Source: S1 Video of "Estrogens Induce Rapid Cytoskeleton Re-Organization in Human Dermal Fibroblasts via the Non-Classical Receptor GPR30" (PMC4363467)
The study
The authors culture primary fibroblasts isolated from abdominal skin of adult female donors, remove steroids from the serum in the medium, add back the estrogen 17β-estradiol (E2), and test how the cells respond and which receptors and signalling pathways are involved.

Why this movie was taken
It is the E2-treated half of a pair; S2 Video is the control without E2. Cells were kept for 2 days in medium with charcoal-treated (desteroidated) serum, and recording began when E2 was added. The images are greyscale transmitted light, with no fluorescent marker. The methods describe 4x4 partly overlapping fields joined into a mosaic, one image every 2 min for 8 h at 37°C and 5% CO2; the 241 frames fit this. The file is one wide strip, and whether it is the whole mosaic or a crop is not stated. The donor, the E2 dose for this movie and the scale are not given, and no clock or treatment label is visible in the frames supplied.

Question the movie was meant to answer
Does the shape of the fibroblasts change over the 8 h after E2 is added, and if so, how, when and in which cells?

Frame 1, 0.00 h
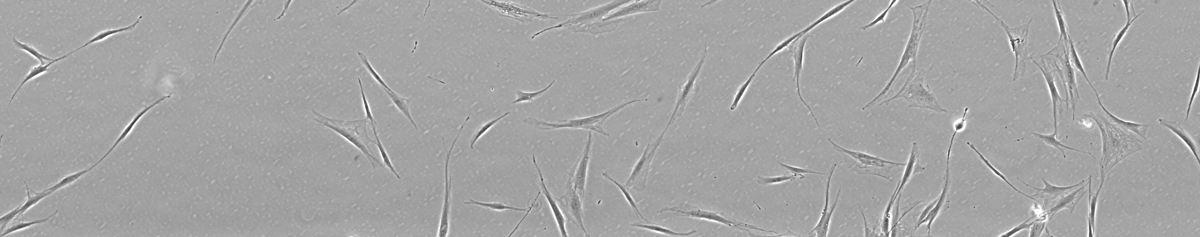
Dermal fibroblasts build and remodel the skin's collagen matrix, and their shape reflects a balance of forces. Actin polymerization, driven largely by Rac and Cdc42, pushes the edge outward; Rho-driven actomyosin pulls it in; integrin adhesions anchor the cell, and microtubules support long processes. Estrogens can reach this machinery in two ways known from other work: nuclear receptors ERα and ERβ change transcription over hours, while membrane-associated receptors, including GPER, can activate kinases within minutes. After two days without serum steroids, E2 has just been added, so the timing of any shape change will hint at which route is used, though it cannot identify the receptor.

At this starting point most cells are narrow, bipolar spindles with long tapering tails and little flattened lamella. In the close-up, the bright phase halos along the cell bodies suggest they are thick and weakly spread, and one cell's slender process reaches a neighbour; whether they are joined or merely touching is unclear. A few cells in the denser region are already broad and flat, so the population is mixed. The few compact, refractile bodies there could be dividing, detaching or dying cells. Spindle shape is common in sparse fibroblasts, so this frame alone cannot attribute it to steroid withdrawal.

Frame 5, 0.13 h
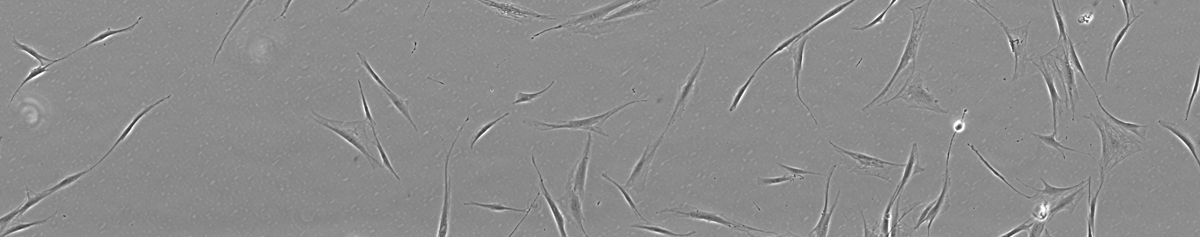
The fibroblasts hold their shape through the first 8 minutes: the spindles keep their long tails, the broad cells stay flat, and the slender process still reaches its neighbour without visible retraction or new lamella. Adhesion, contractile pull and microtubule support therefore seem to remain close to balance. Any immediate E2 effect is not strong enough to cause visible collapse or spreading across the population. This does not exclude early signalling, because receptor-linked kinases can be active before the cell outline moves, and small ruffles could escape detection at this magnification. Such a short interval also says little about slower transcriptional effects.

One correction: the refractile body beside the broad flat cell has shifted away within 2 minutes and keeps drifting, so it is a loose cell or debris rather than an attached cell changing shape. The bright rounded body on a long process stays in place, and its state remains unclear.

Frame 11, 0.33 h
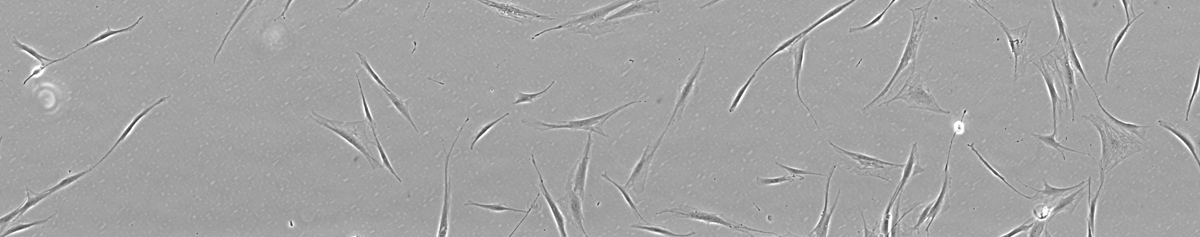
One fibroblast in the sparse region is rounding up, while the rest of the population keeps its spindle or flat shapes. Its body first loses its small spikes and smooths. From about 0.23 h its free tail shortens, fastest between 0.27 and 0.30 h, and by 0.33 h the body is compact with a bright phase halo, meaning it has thickened. The opposite end still reaches its neighbours, so the cell has not detached. Contractile pull is probably overcoming adhesion at the tail, through Rho-driven myosin, adhesion release or both.

Entry into mitosis is a strong candidate, since fibroblasts commonly round within minutes at that stage, but contractile retraction or early death would look similar. If it is mitosis, the cell was probably already in G2 when E2 arrived, because 20 minutes is too short to go from G1 to division. A single rounding cell therefore cannot be credited to E2; two daughters respreading would support division.

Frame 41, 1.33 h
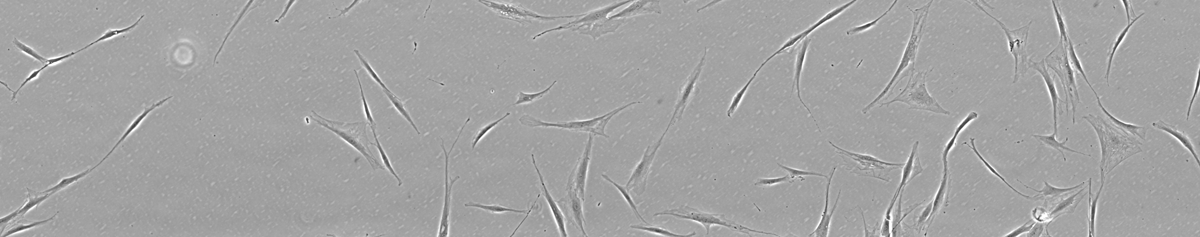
Two fibroblasts complete division in this interval. The one in the sparse region is a tight, bright ball by about 0.50 h, becomes lobed at 0.67 h, and by 0.83 h a rounded daughter sits beside a second, irregular one. Both lengthen quickly, and by 1.17 h they are slender spindles pointing opposite ways, one lying along the neighbour's process. That favours mitosis over contraction or death. As in other cultured cells, exit from mitosis probably lowers cortical tension and lets adhesions re-form; the neighbour's process or retained attachments may guide the respreading.

The bright rounded body on a long process, whose state was unclear, divides first: it pinches into two lobes by 0.40 h, two distinct round daughters are visible by 0.47 h, and they flatten into an end-to-end pair by about 0.73–0.83 h. It was already round when recording began, so it had probably entered mitosis before E2 arrived.

The sparse-region cell was probably also committed by then. Most other fibroblasts keep their shape, so 80 minutes of E2 has produced no visible population-wide change, and the new daughters still adopt the spindle form.

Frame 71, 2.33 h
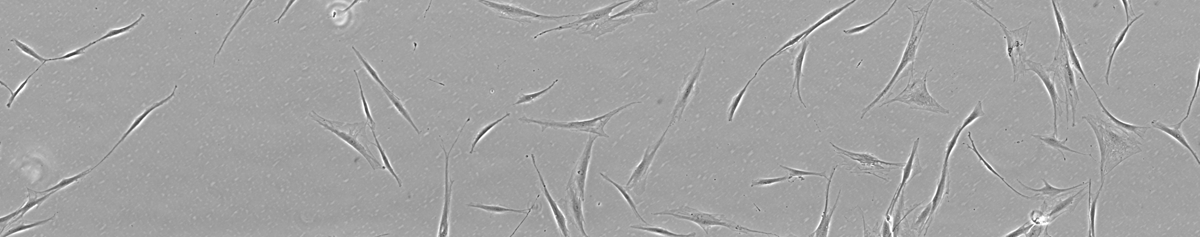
The fibroblasts are remodelling mainly at their ends, and the population remains largely spindle-shaped, with a few broad cells. The long spindle in the sparse region slowly advances its free tip, which bends and thins from about 1.6 h and looks briefly forked at 2.17 h, probably as short actin-driven protrusions probe the substrate. The round, out-of-focus body passing near it is a floating cell or debris.

Different cells change in different directions. A small, angular fibroblast in the middle loses its side projection and is bipolar by about 1.8 h. A spindle in the denser region withdraws its long, thin lower tail by about 1.9 h, leaving a faint beaded trace on the substrate, probably a retraction fibre. Close by, the outer daughter of the early division does the opposite and spreads its free end into a small fan-shaped lamella, which it keeps to 2.33 h. Rac-driven protrusion at some ends and Rho-driven retraction at others could explain all three. In the sparse region the lower daughter shifts slightly away from its sister, which fits early migration after division.

These changes look like ordinary polarization and migration. Even at 2.33 h after E2 there is no clear common response, although a slower transcriptional effect remains possible.

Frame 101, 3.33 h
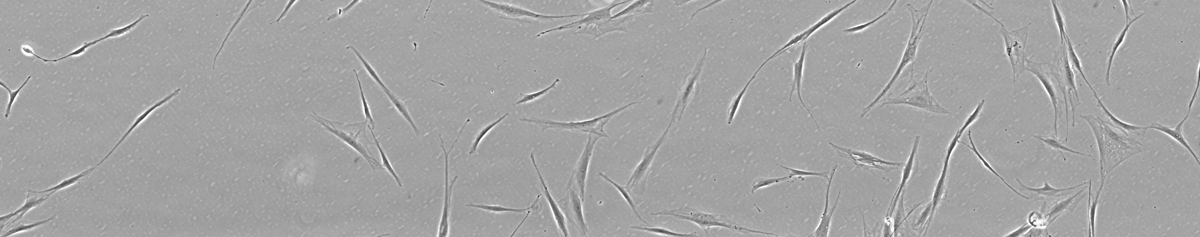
Two neighbouring fibroblasts in the sparse region separate, and one rounds up, while the rest of the population stays spindle-shaped or flat. The lower cell is a daughter of the first sparse-region division. Its slender process turns kinked and beaded by 2.67 h, and the thin strand beyond the kink parts from the upper cells at about 3.00 h. Only that strand withdraws: the process ends in a small knob near the former kink and stays extended, so adhesion there still resists tension. Adhesion or cell-cell contact at the strand probably failed under actomyosin tension, as in ordinary tail release. The upper cell then pulls in its blade-like free end after about 3.10 h and brightens into a compact, thick body by 3.33 h, still tethered to its other neighbour by a thin strand.

This rounding resembles the earlier mitotic one. The upper cell was already present, undivided, beside the first dividing cell, so it is not one of those daughters and a first mitosis here is plausible. Contraction or early death would still look similar; its later behaviour should decide.

The long spindle nearby creeps onward and keeps its trailing process. More than 3 h after E2, these local changes still do not add up to a shared response.

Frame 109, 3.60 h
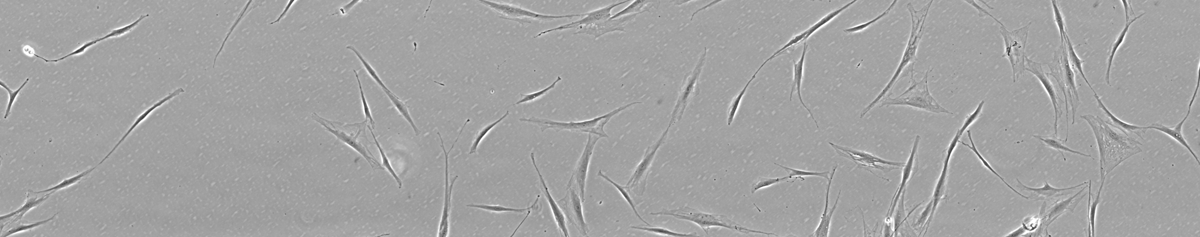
The fibroblasts hold their shape over these 16 minutes, so contraction, adhesion and protrusion stay near balance about 3.6 h after E2. In the close-up, a broad fibroblast keeps its thin lamella stretched toward two spindle-shaped neighbours, and its edge and their tips barely move. That sheet probably stays anchored by adhesions at its ends, with cortical tension drawing the free edge between them into a concave arc; whether the cells are joined or only overlap is unresolved. The out-of-focus body drifting past leaves them undisturbed, consistent with a loose cell or debris above the focal plane.

The recently rounded fibroblast in the sparse region becomes a rounder, bright ball by about 3.5 h, still tethered by its thin strand. At 3.60 h it turns slightly oval, with two dark spots in place of one, which hints at the elongation of anaphase. Two daughters are not yet visible, so contraction and early death remain possible. The long spindle's free tip advances only marginally. No shared shape response to E2 is visible yet.

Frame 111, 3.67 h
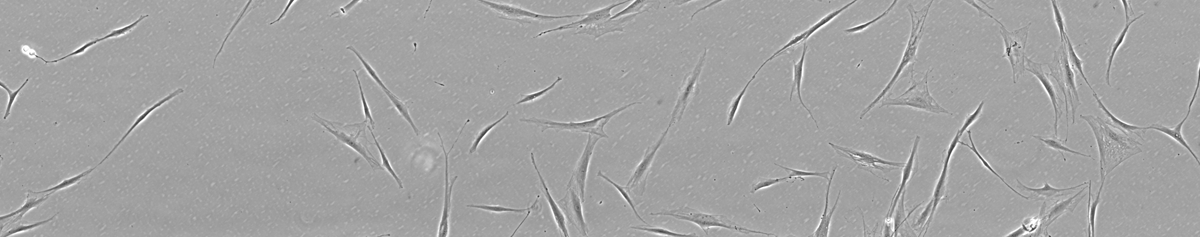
The rounded fibroblast in the sparse region is probably dividing. Slightly oval with two dark spots at 3.60 h, its bright body looks lobed by 3.63 h and is pinched into two slightly unequal bright lobes by 3.67 h, still tethered to its neighbour. An actomyosin ring constricting the cell in cytokinesis could do this within minutes, and the delay after rounding resembles that of the earlier division. Large blebs from a contracting or dying cell could look alike at this scale; two respreading daughters would decide. Mitosis is now a stronger candidate than at 3.33 h, and it fits this cell's history, since it had not divided earlier in the movie.

The other fibroblasts hold their shape. In the close-up, one cell keeps both branches of its forked process extended and the broad cell's lamella stays taut, so adhesions still balance contraction. The loose body drifts on above them. No shared response to E2 is visible.

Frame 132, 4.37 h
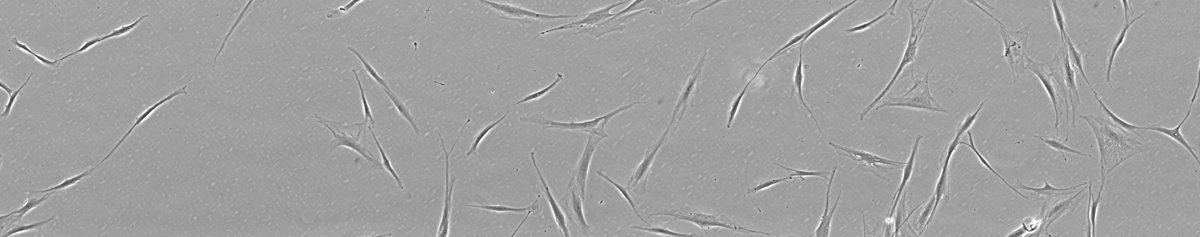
The rounded fibroblast in the sparse region has divided, and its two daughters respread, which confirms mitosis and rules against death. Two separate round bodies are clear by 3.80 h; each puts out a pointed end by 3.90 h, and by 4.10 h they are flattened spindles lying end to end. Falling cortical tension and renewed adhesion at mitotic exit would produce this, as in the first division. The thin tether to the next cell does not survive intact: it fades from about 3.87 h, and by 4.10 h a gap, bridged at most by a faint fibre, separates the inner daughter from that neighbour. Fine new protrusions meet across it by about 4.33 h, so contact is lost and rebuilt.

The broad, flat fibroblast in the sparser part of the field also changes. From about 3.95 h short spikes and a side lamella grow from its smooth outer edge, and the body beside them becomes indented, so by 4.37 h the cell is more star-shaped. Local protrusion beside local contraction could do this.

Near the upper margin, a cell end withdraws from view between 3.80 and 3.90 h, probably tail release under actomyosin tension. At 4.37 h after E2, most cells still keep their form and no common shape change is visible.

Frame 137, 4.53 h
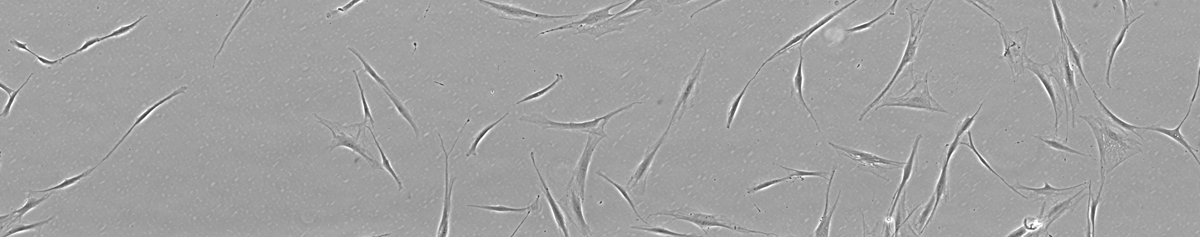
Most fibroblasts keep their spindle or flat shapes over these 10 minutes, so adhesion and contraction remain near balance about 4.5 h after E2. In the close-up, a bipolar fibroblast keeps one end against a neighbouring pair while its long tail and fine side process stay extended. The tail tip may creep slightly toward the next cell, but the body barely moves and neither end releases. Intact adhesions, with microtubules probably supporting the thin processes, would hold this form under tension. The loose, out-of-focus body drifting overhead says nothing about cell shape.

In the chain of spindles in the sparse region, the two new daughters now draw apart. Each gathers into its own thick body, joined only by a thin strand, and the outer one carries a faint lamella at its free end and a small side spike by 4.50 h. Opposing traction by the daughters, with protrusion at their outer ends, would stretch the junction in this way. No shared response to E2 appears.

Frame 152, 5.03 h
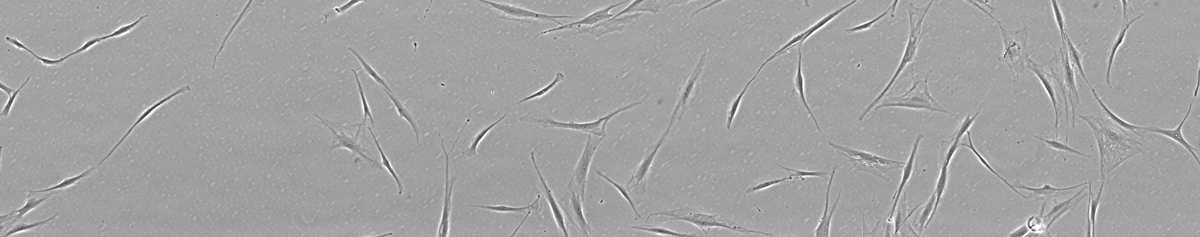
The fibroblasts mostly hold their spindle or flat shapes to 5.03 h, with slow remodelling at a few free ends. In the sparse region, the outer of the two recent daughters advances its free end and narrows it into a more tapered tip, while the far end of the chain hardly moves. The inner daughter's junction with the next cell, broken and re-bridged about an hour earlier, thickens into a continuous process by about 5.00 h. The chain therefore lengthens and tightens its contacts rather than recoils; Rac-driven protrusion carrying the outer daughter from its sister would fit. The broad fibroblast in the sparser region keeps its new spikes and side lamella.

In the close-up, the bipolar fibroblast stays in contact with the neighbouring pair and keeps its long tail, although its body may slip slightly tailward. The tail tip hardly advances, so the creep suggested at 4.53 h has not become sustained growth toward the next cell. Tip adhesions evidently still bear the tension. About 5 h after E2, elongation persists, but no shared change in shape is visible; a slow, graded response would need measurement against the control.

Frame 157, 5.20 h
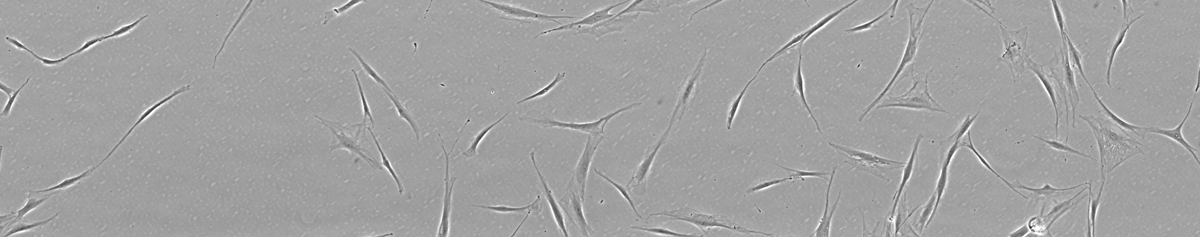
The fibroblasts largely hold their shapes over these 10 minutes, so adhesion still balances contraction about 5.2 h after E2. In the close-up, a broad, thin fibroblast keeps its pointed corners and inward-curving edges beside a neighbouring spindle. Adhesions probably hold the corners while cortical actomyosin draws the free edges between them into arcs. Its granular interior, probably organelles around the nucleus, is visible because the cell is so flat. This cell was already broad and flat earlier, so its form is no evidence of an E2 response.

The clearest remodelling is at the blunt ends of two short spindles in the middle of the field. One keeps a small fan of lamella whose edge shifts from frame to frame, and the other's squared end breaks into two short points by 5.20 h. Neither body rounds, and neither cell tapers or recoils, so these ends are probably ruffling and testing the substrate, as in ordinary polarization. The outer spindle chain barely extends further. Such local ruffling does not amount to a shared response.

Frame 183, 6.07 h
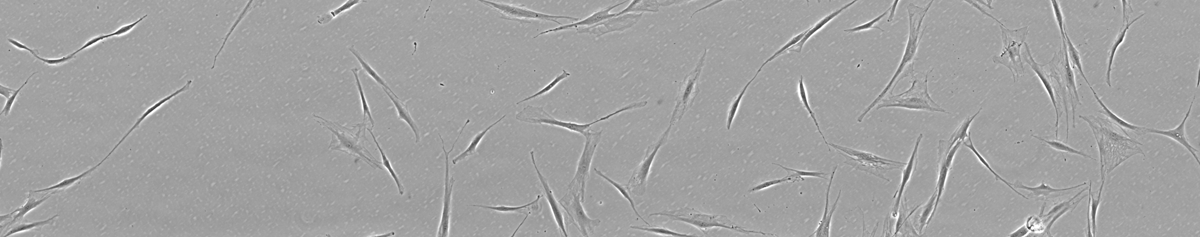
One spindle fibroblast in the middle of the denser region shifts its hold from one end to the other, a clear case of tail release. Its lower process first grows out and meets the tip of a neighbouring flat cell by about 5.6–5.7 h. Only then does the upper process, which had reached the spindles above, thin and part from them at about 5.75–5.80 h; it collapses to a stub between 5.87 and 5.90 h, leaving a thick, bright, blunt-ended body. By 6.07 h the body is slender again, with the lower contact intact. Adhesion or cell contact at the upper end probably failed under actomyosin tension once the lower end was anchored. No rounding to a ball or division is seen, though weakening adhesion before mitosis cannot be excluded.

A short spindle in the middle of the field draws its fan-shaped end out into a narrow process that nears a neighbour's long process by 6.07 h. In the close-up, the broad fibroblast keeps its corners and arced edges, and the nearby spindle keeps both tips, so their adhesions hold. The outer spindle chain has stopped lengthening. At about 6 h after E2, remodelling remains confined to individual cells, with no shared shape response visible.

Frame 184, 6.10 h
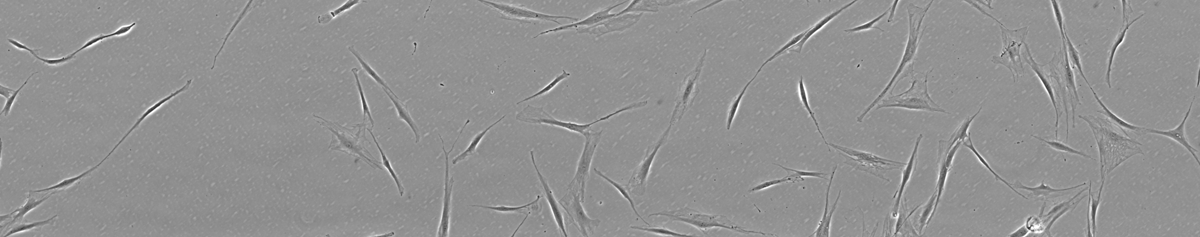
The outermost fibroblast of the chain in the sparse region loses its grip at its free end and recoils. Within 2 minutes its long tapered process shortens to a stub, while the body shifts slightly toward its neighbour, becoming shorter and thicker with a brighter halo. Such abrupt shortening points to a failed tip adhesion under stored elastic and actomyosin tension, rather than gradual loss of protrusion. The strand to the next cell remains intact, so this cell is now held mainly from its inner side. Earlier in this movie a cell that went on to divide also began by pulling in one tail within minutes, so mitotic entry and simple tail release are both open; later frames must decide.

The close-up also shows two separate thick bodies joined by a thin strand at this end of the chain. They are not sisters: the outer one is an original cell that has not divided so far, and its inner partner is a daughter of the first sparse-region division that settled along its process.

The nearby slender process keeps its tip, and the other fibroblasts hold their shapes. A single recoil about 6.1 h after E2 is ordinary fibroblast behaviour and does not show a shared response.

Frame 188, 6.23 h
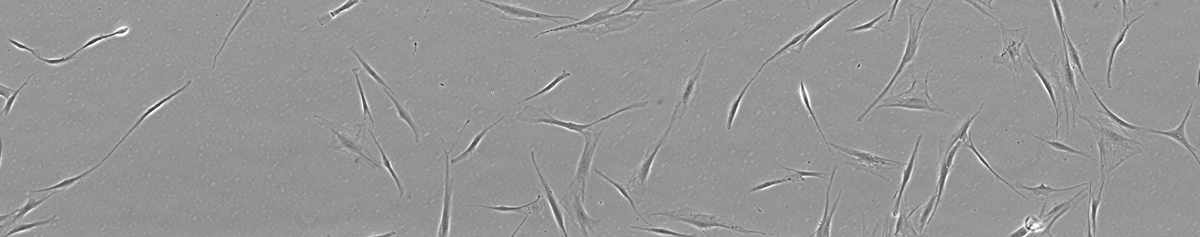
The outermost fibroblast of the chain in the sparse region keeps contracting after losing its tip. The stub left at 6.10 h shortens further, quickly by 6.13 h and then more slowly, and by 6.23 h the body is a small, compact knob with a bright halo, so it has thickened. Elastic recoil should be over within seconds to minutes, so the slower phase is probably actomyosin contraction with few adhesions left to resist it. The strand to its neighbour still holds, and no new protrusion has formed. The continued rounding strengthens the case for mitotic entry, which is plausible because this cell has not divided earlier in the movie; contraction and early death remain open.

In the close-up, a thick spindle keeps its long, beaded process against the tip of a broad fibroblast, whose thin side sheet stays extended. Their attachments therefore still bear the tension. Most other fibroblasts hold their shapes, so this rounding remains a single-cell event.

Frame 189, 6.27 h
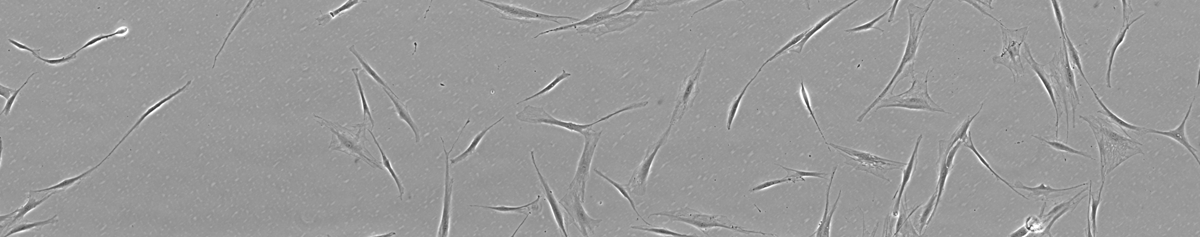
The fibroblasts hold their shapes over these 2 minutes, so adhesion still balances contraction about 6.3 h after E2. In the close-up, a spindle keeps its thick, bright body and the fine process that meets the tip of a broad fibroblast, and neither end of that contact recoils. A neighbouring fibroblast keeps its long process extended, and its blunt, slightly widened end stays in place. That end is probably a small adhesive pad with a little lamella, anchoring the process but not advancing. The spindle's free end may narrow and withdraw very slightly, but the shift is too small to call a release.

The outermost fibroblast of the sparse-region chain remains a compact, bright knob tethered to its neighbour, perhaps marginally rounder. It has neither respread nor divided, so persistent contraction, mitosis and early death all stay open. No shared response to E2 is visible.

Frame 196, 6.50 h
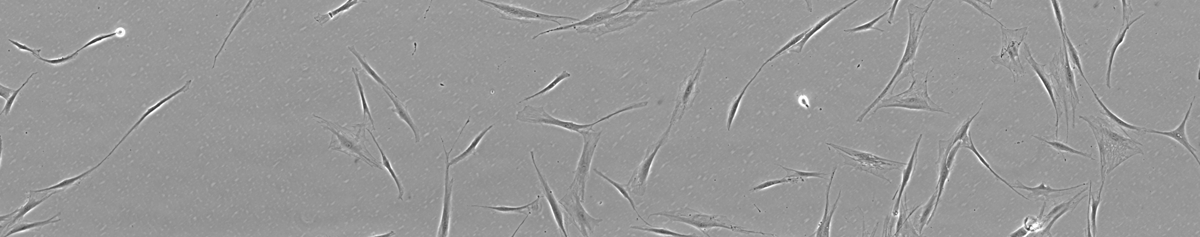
A second fibroblast is rounding up, this time in the denser region. It is the spindle that released its upper end near 5.8 h. Its lower process, which reached the flat neighbour, loses that contact by 6.30 h and recoils almost to the body by 6.33 h. The body compacts quickly by 6.40 h, and the upper process then withdraws more slowly, leaving a thick, bright cell with a small stub at 6.50 h. Tip adhesion probably failed under tension, after which adhesion loss and Rho-driven cortical contraction completed the rounding. Losing both processes favours mitotic entry over ordinary tail release. Detachment or early death is still possible; two daughters would decide.

The outer cell of the sparse-region chain becomes a rounder bright ball, still tethered and undivided. In the middle of the field, the short spindle that had been drawing out one end touches its neighbour's long process by 6.40 h and pulls in its opposite tip, so it shifts toward the new contact. The other fibroblasts keep their shapes, so two rounding cells at 6.5 h do not amount to a shared E2 response.

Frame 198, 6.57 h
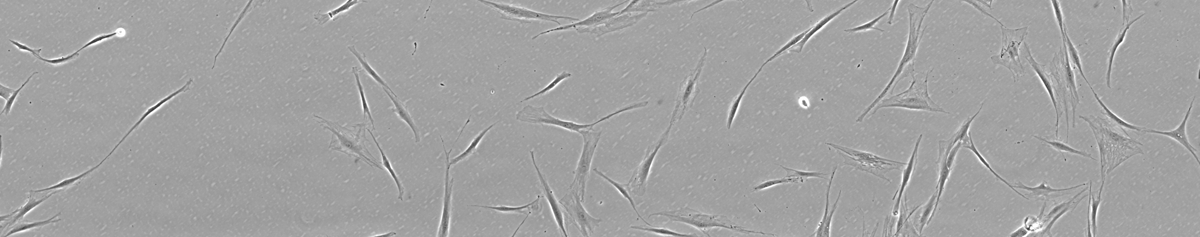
The fibroblast rounding in the denser region has nearly finished, while the rest of the population holds its shape. The small stub left at 6.50 h is drawn into the body by 6.57 h, leaving a compact, bright oval with a darker centre. Cortical actomyosin is probably still gathering in the last process after the tip adhesions were lost. No cleavage or separate daughters are visible, so mitotic entry stays the leading reading, with detachment or early death still open. The outer cell of the sparse-region chain remains a bright, tethered ball that has neither respread nor divided.

In the close-up, an elongated fibroblast keeps a thin sheet at its lower end against a neighbouring spindle, and its narrow upper process still meets another cell. Neither contact recoils and the sheet hardly advances, so adhesion there probably balances contraction. About 6.6 h after E2, no shared shape response is visible.

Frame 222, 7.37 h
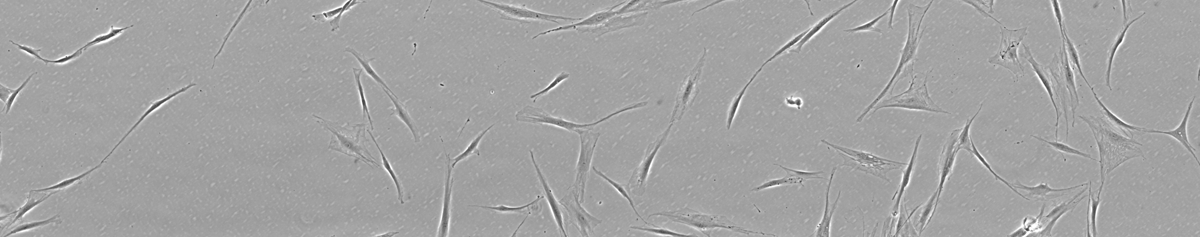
Both rounded fibroblasts divide in this interval, which settles their rounding as mitosis. The outer cell of the sparse-region chain goes first: its ball bulges toward its neighbour at 6.60 h and has two lobes by 6.67 h. The inner lobe flattens by about 6.77 h into a dark body laid along the neighbour, while the outer one stays a bright ball until about 6.93 h, then sends out a free tip and is a spiky, tethered spindle by 7.37 h. The inner daughter's early flattening suggests that the neighbour or retained attachments help it respread, though its boundary with that neighbour is soon lost.

The denser-region cell stays a tight ball through 6.70 h, elongates slightly by 6.83 h and is two touching lobes by about 6.90–6.97 h, as expected when an actomyosin ring pinches a cell in two. Its daughters put out short spikes from about 7.1 h and are irregular by 7.37 h, still close together. Cortical tension is probably falling as adhesions re-form, but neither is a spindle yet.

Near the upper margin, a small new lamella grows beside a cell's existing process from about 6.6 h. Most other fibroblasts keep their shapes, so rounding and respreading remain individual events 7.4 h after E2.

